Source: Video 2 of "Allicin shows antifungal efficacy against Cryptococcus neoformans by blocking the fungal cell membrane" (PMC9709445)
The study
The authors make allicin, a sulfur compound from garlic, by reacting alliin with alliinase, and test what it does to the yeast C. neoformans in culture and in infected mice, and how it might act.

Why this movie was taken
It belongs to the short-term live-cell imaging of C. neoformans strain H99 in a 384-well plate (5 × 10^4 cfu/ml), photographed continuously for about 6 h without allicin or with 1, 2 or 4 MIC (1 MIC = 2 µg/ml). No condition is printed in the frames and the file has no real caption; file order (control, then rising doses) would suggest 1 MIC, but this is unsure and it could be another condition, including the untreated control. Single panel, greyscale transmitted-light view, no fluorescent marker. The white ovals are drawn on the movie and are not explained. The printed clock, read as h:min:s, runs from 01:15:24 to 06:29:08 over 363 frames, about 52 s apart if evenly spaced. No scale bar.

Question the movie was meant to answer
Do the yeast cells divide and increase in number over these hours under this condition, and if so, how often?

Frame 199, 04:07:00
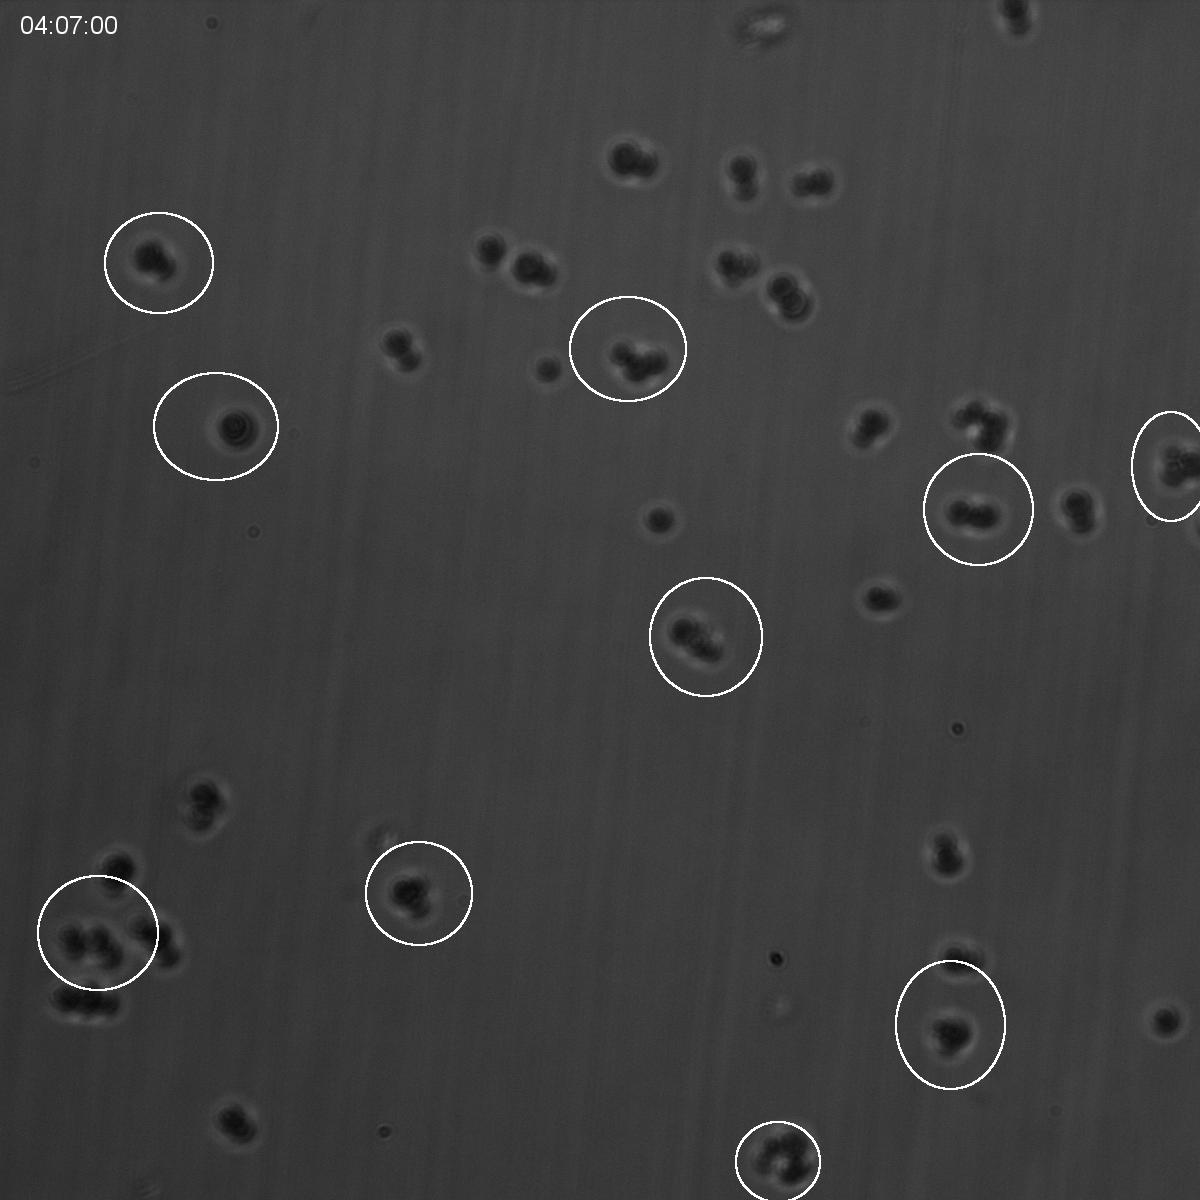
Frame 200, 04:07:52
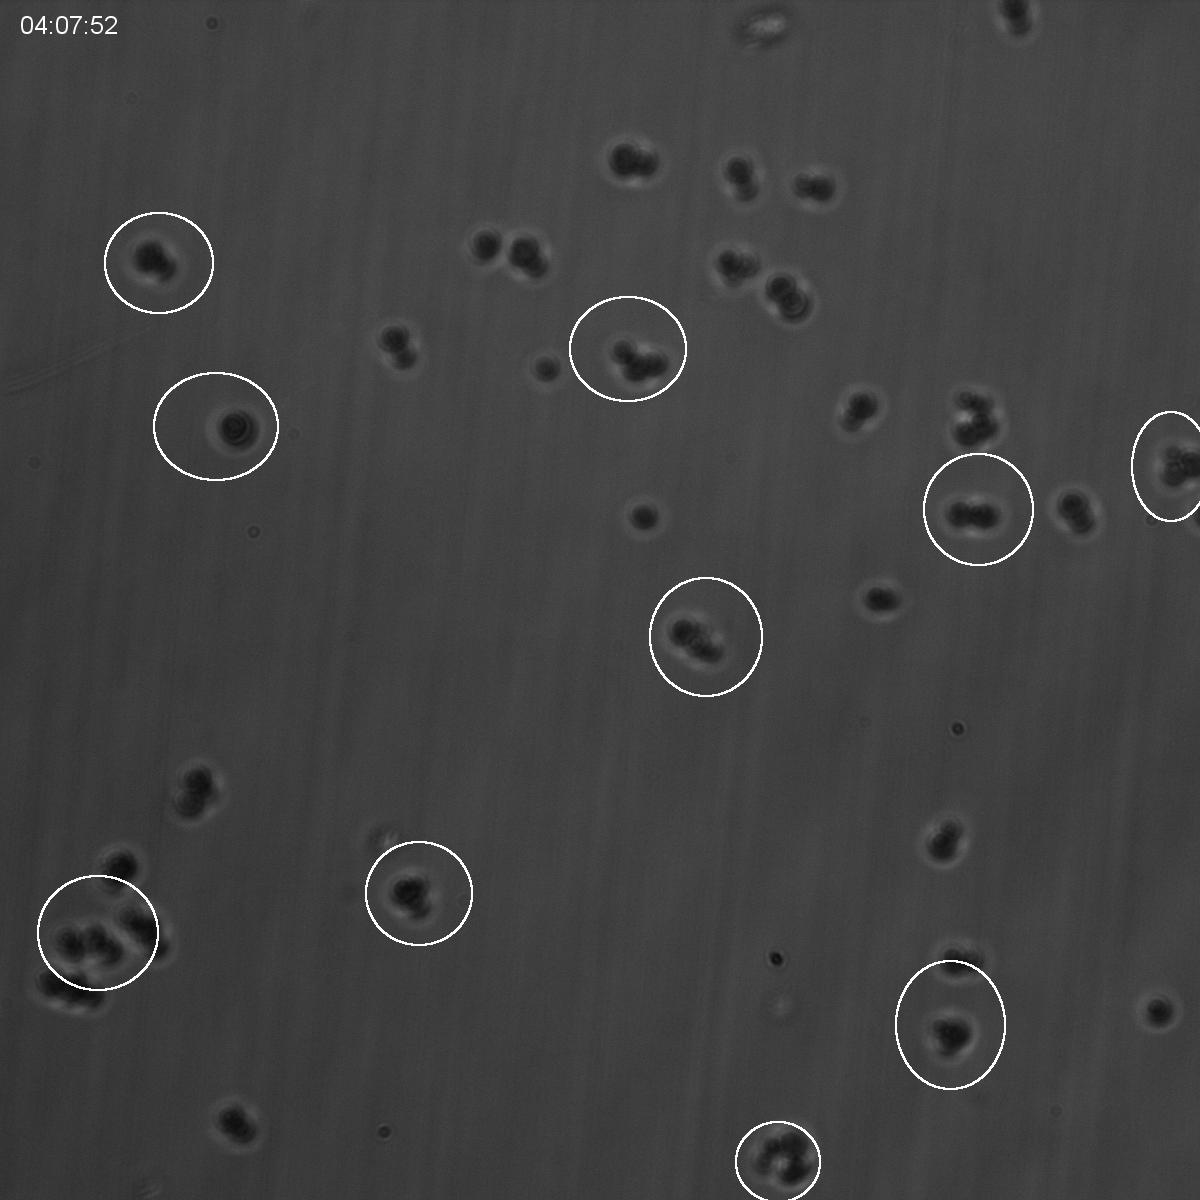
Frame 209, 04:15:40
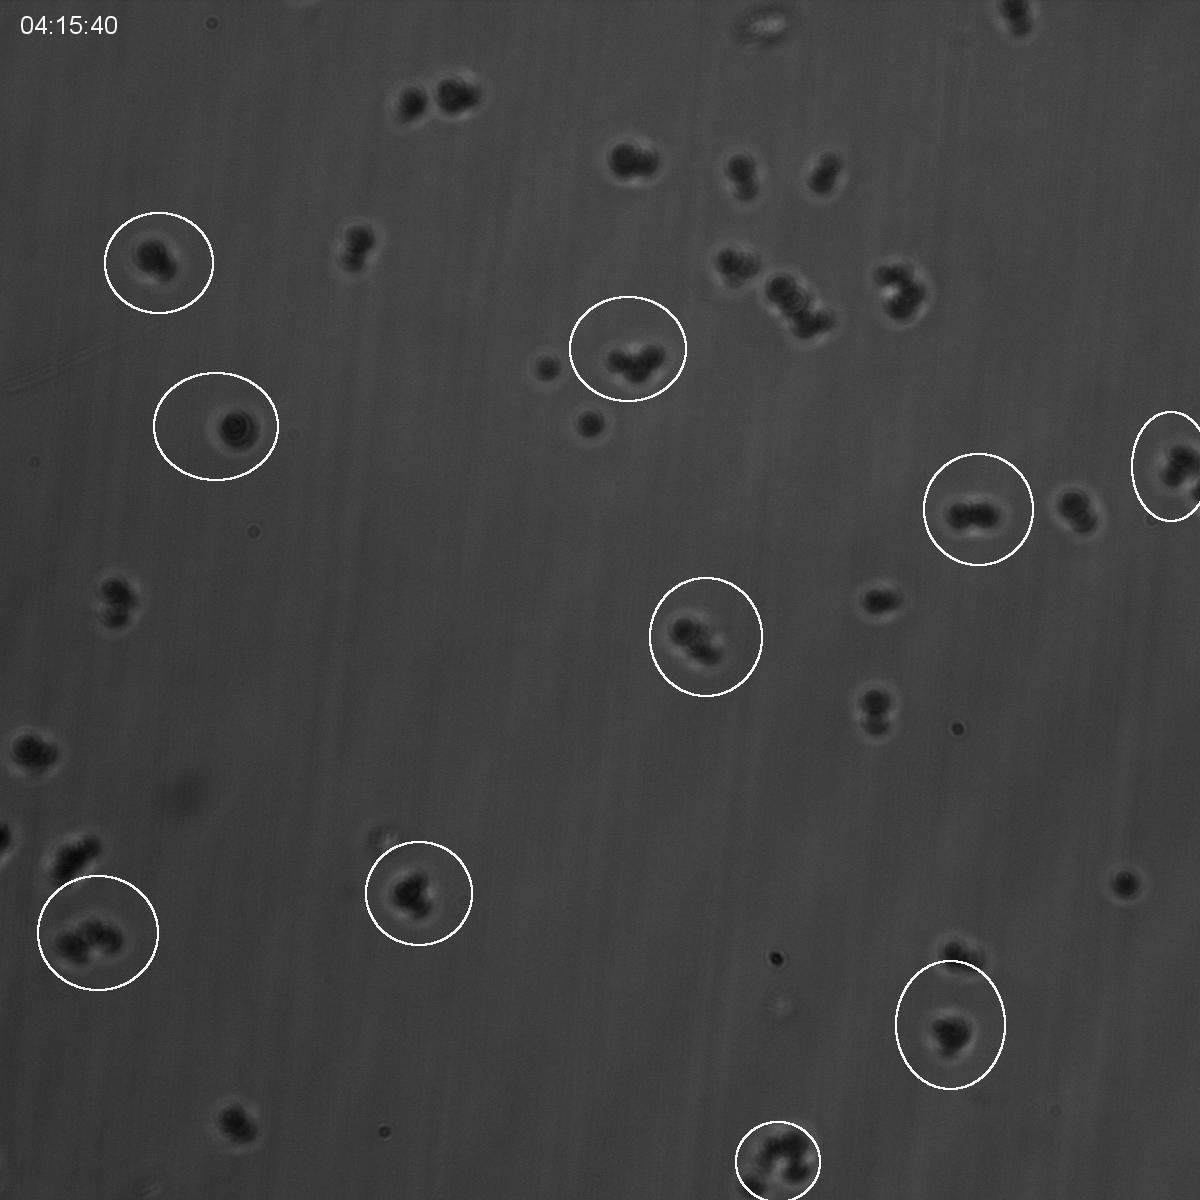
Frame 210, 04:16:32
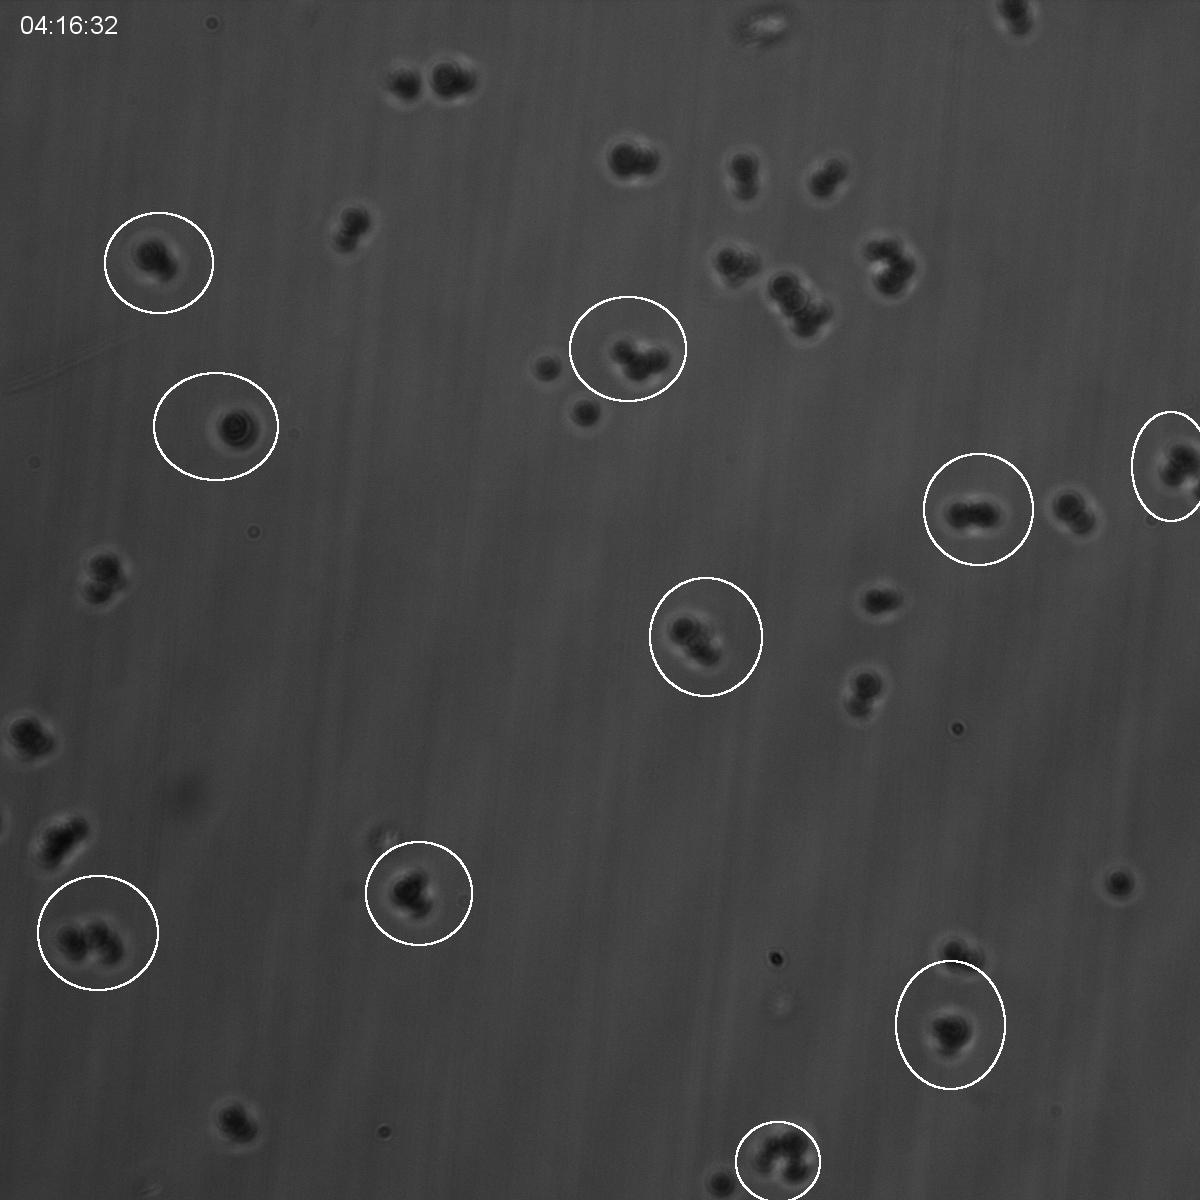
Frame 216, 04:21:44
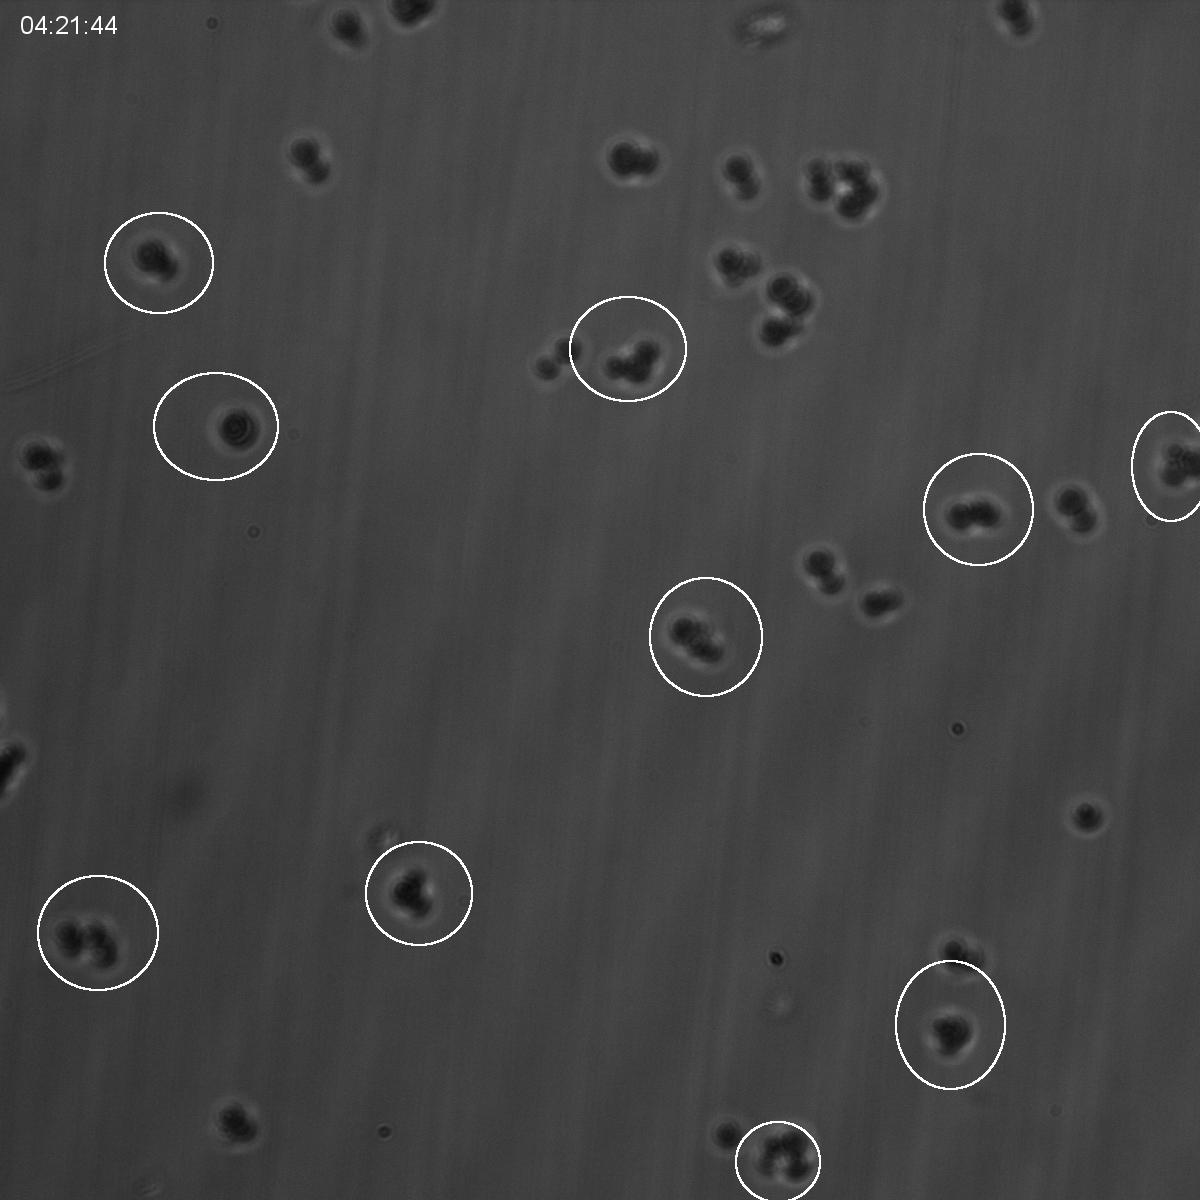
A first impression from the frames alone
Newly released daughters in the same field have very different delays before budding. The daughter right of the right-hand oval projects a bud about 55 minutes after release. The one beside the upper-middle oval stays small and round from about 04:02 to the end, and the one at the lower-right oval's edge from about 04:24, each more than two hours. All three share medium and temperature. Small daughters are expected to grow in G1 before budding, but this spread suggests different birth sizes, damage, death or a quiescent state (inference). If allicin is present, unequal drug stress between cells is another possibility.

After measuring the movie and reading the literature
Growing yeast daughters wait unequally before budding
In what the paper's figure indicates is the untreated well, one of three freed yeast daughters budded within an hour while the other two enlarged for over two hours with no visible bud; the cause was not tested, and such spread is expected for this yeast.

First, what could not be tested: DNA content, viability, depth and true birth time are not recorded, so no cause is shown. The claim covers three cells in one movie.

Cryptococcus divides by budding, and a detached daughter normally enlarges before making its own bud. Of three daughters left stuck in this field, one (B, right of the right-hand oval) is freed at 04:27:48 and bulges 42-59 minutes later. Two do not visibly bud by the end: A, by the upper-middle oval, for 146 minutes, and C, on the lower-right oval, for 125. The observation stands.

The first reader proposed that growth would tell a long G1 from arrest. Both silent cells grow: A's radius from 11.7 to 13.8 pixels, C's from 13.5 to 15.0, while fixed specks widen by 4% or less. A flat, non-growing arrest is therefore unlikely. But the test is weaker than it looks: in Video 1, whose ovals match the 4 MIC row, single cells also enlarge without budding (5 of 5 tracks). Growth alone does not show a cell is cycling.

Allicin is an unlikely cause, since this movie's ovals match the Control row of Figure 2D, if that label is right.

Size and the choice of clock may explain A. It was freed small as another cell passed, whereas B was already near its partner's size, so release is not a common birth time. A reached B's budding radius only 20-34 minutes before the film ends. Against this, A passed the area at which two other tracks elongated. C is not explained by size compared with B: measured through the same mask it exceeds B's budding radius by about 7% and shows no bud. Yet its final size lies within the 499-741 pixel spread of six elongating tracks, half its outline is hidden and its fitted centre shifts. A hidden bud remains possible.

The paper passages, Figure 2 and the tables I looked at report average division, not single daughters. The nearest paper opened says bud emergence in C. neoformans can fall anywhere from G1 to G2, with loose synchrony; unbudded G2 cells under starvation are also known, and in baker's yeast smaller daughters wait longer, with added noise. What is left as new is three traces, not a principle. Filming longer with z-stacks and a DNA stain would decide C.

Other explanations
Judged probabilities, not exclusive across cells. 
1. Size at release alone sets the delay, 10%: fits A v B, fails C v B; 6 tracks elongate over 499-741 px. 
2. Flat arrest or death, under 5%: 2 of 2 silent cells enlarge while specks do not. 
3. Enlarging but stalled or damaged cells, 15%: not excluded, because cells in the Video 1 field enlarge unbudded; no viability dye. 
4. Unbudded G2 delay as culture ages or oxygen falls, 20% for C: known in the species; DNA content and oxygen not measured. 
5. Hidden bud, 20% for C (half its outline hidden, no z-stack), 7% for A; none appears in frames 361-363, where brightness changes, but that is not a z-stack. 
6. Unequal allicin stress, under 5%: ovals match the Control row; depends on the figure labels being right. 
7. Defocus as the source of growth, 5% for A (18% radius against 4% or less in specks), 15% for C (about 11%, with centre shift).

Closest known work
Nearest: PMC5137879 (opened, passages): H99-derived C. neoformans, elutriated small daughters, bud emergence period about 75 min, weaker bud synchrony after the first cycle, and bud emergence over a broad interval from G1 to G2. Same species and same loose timing; population counts rather than single freed daughters. 
PMC8510536 (opened, passages): unbudded 2C cells under starvation and in vivo; cites (not opened) reports of delayed bud emergence with growth phase and unbudded G2 arrest at low oxygen. Has the DNA content missing here. 
PMC2756959 (opened, passages): S. cerevisiae time-lapse, smaller daughters have longer G1 with size-independent noise. Different yeast. 
PMC6620289, PMC6018158 (not opened). 
Left as new: only three single-cell traces with growth in one untreated field; no new principle.

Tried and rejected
Threshold area for C rejected because the oval cuts it; replaced by a masked circle fit, with the same mask tested on A and B. Feature near (957,808) gave unstable fits and was dropped as a focus control. First detector run returned nothing, rerun in a check. Radius fit failed for E881 and two Video 1 cells. Relating start size to delay over all singles was dropped because most drift in with unknown birth time; only two of those buddings were checked by eye. A small cell near (803,591), unbudded for frames 1-137 (about 118 min), is left out of the count: its birth was not seen and an area dip near frame 60 leaves identity unsure. Three view crops missed the cells meant.

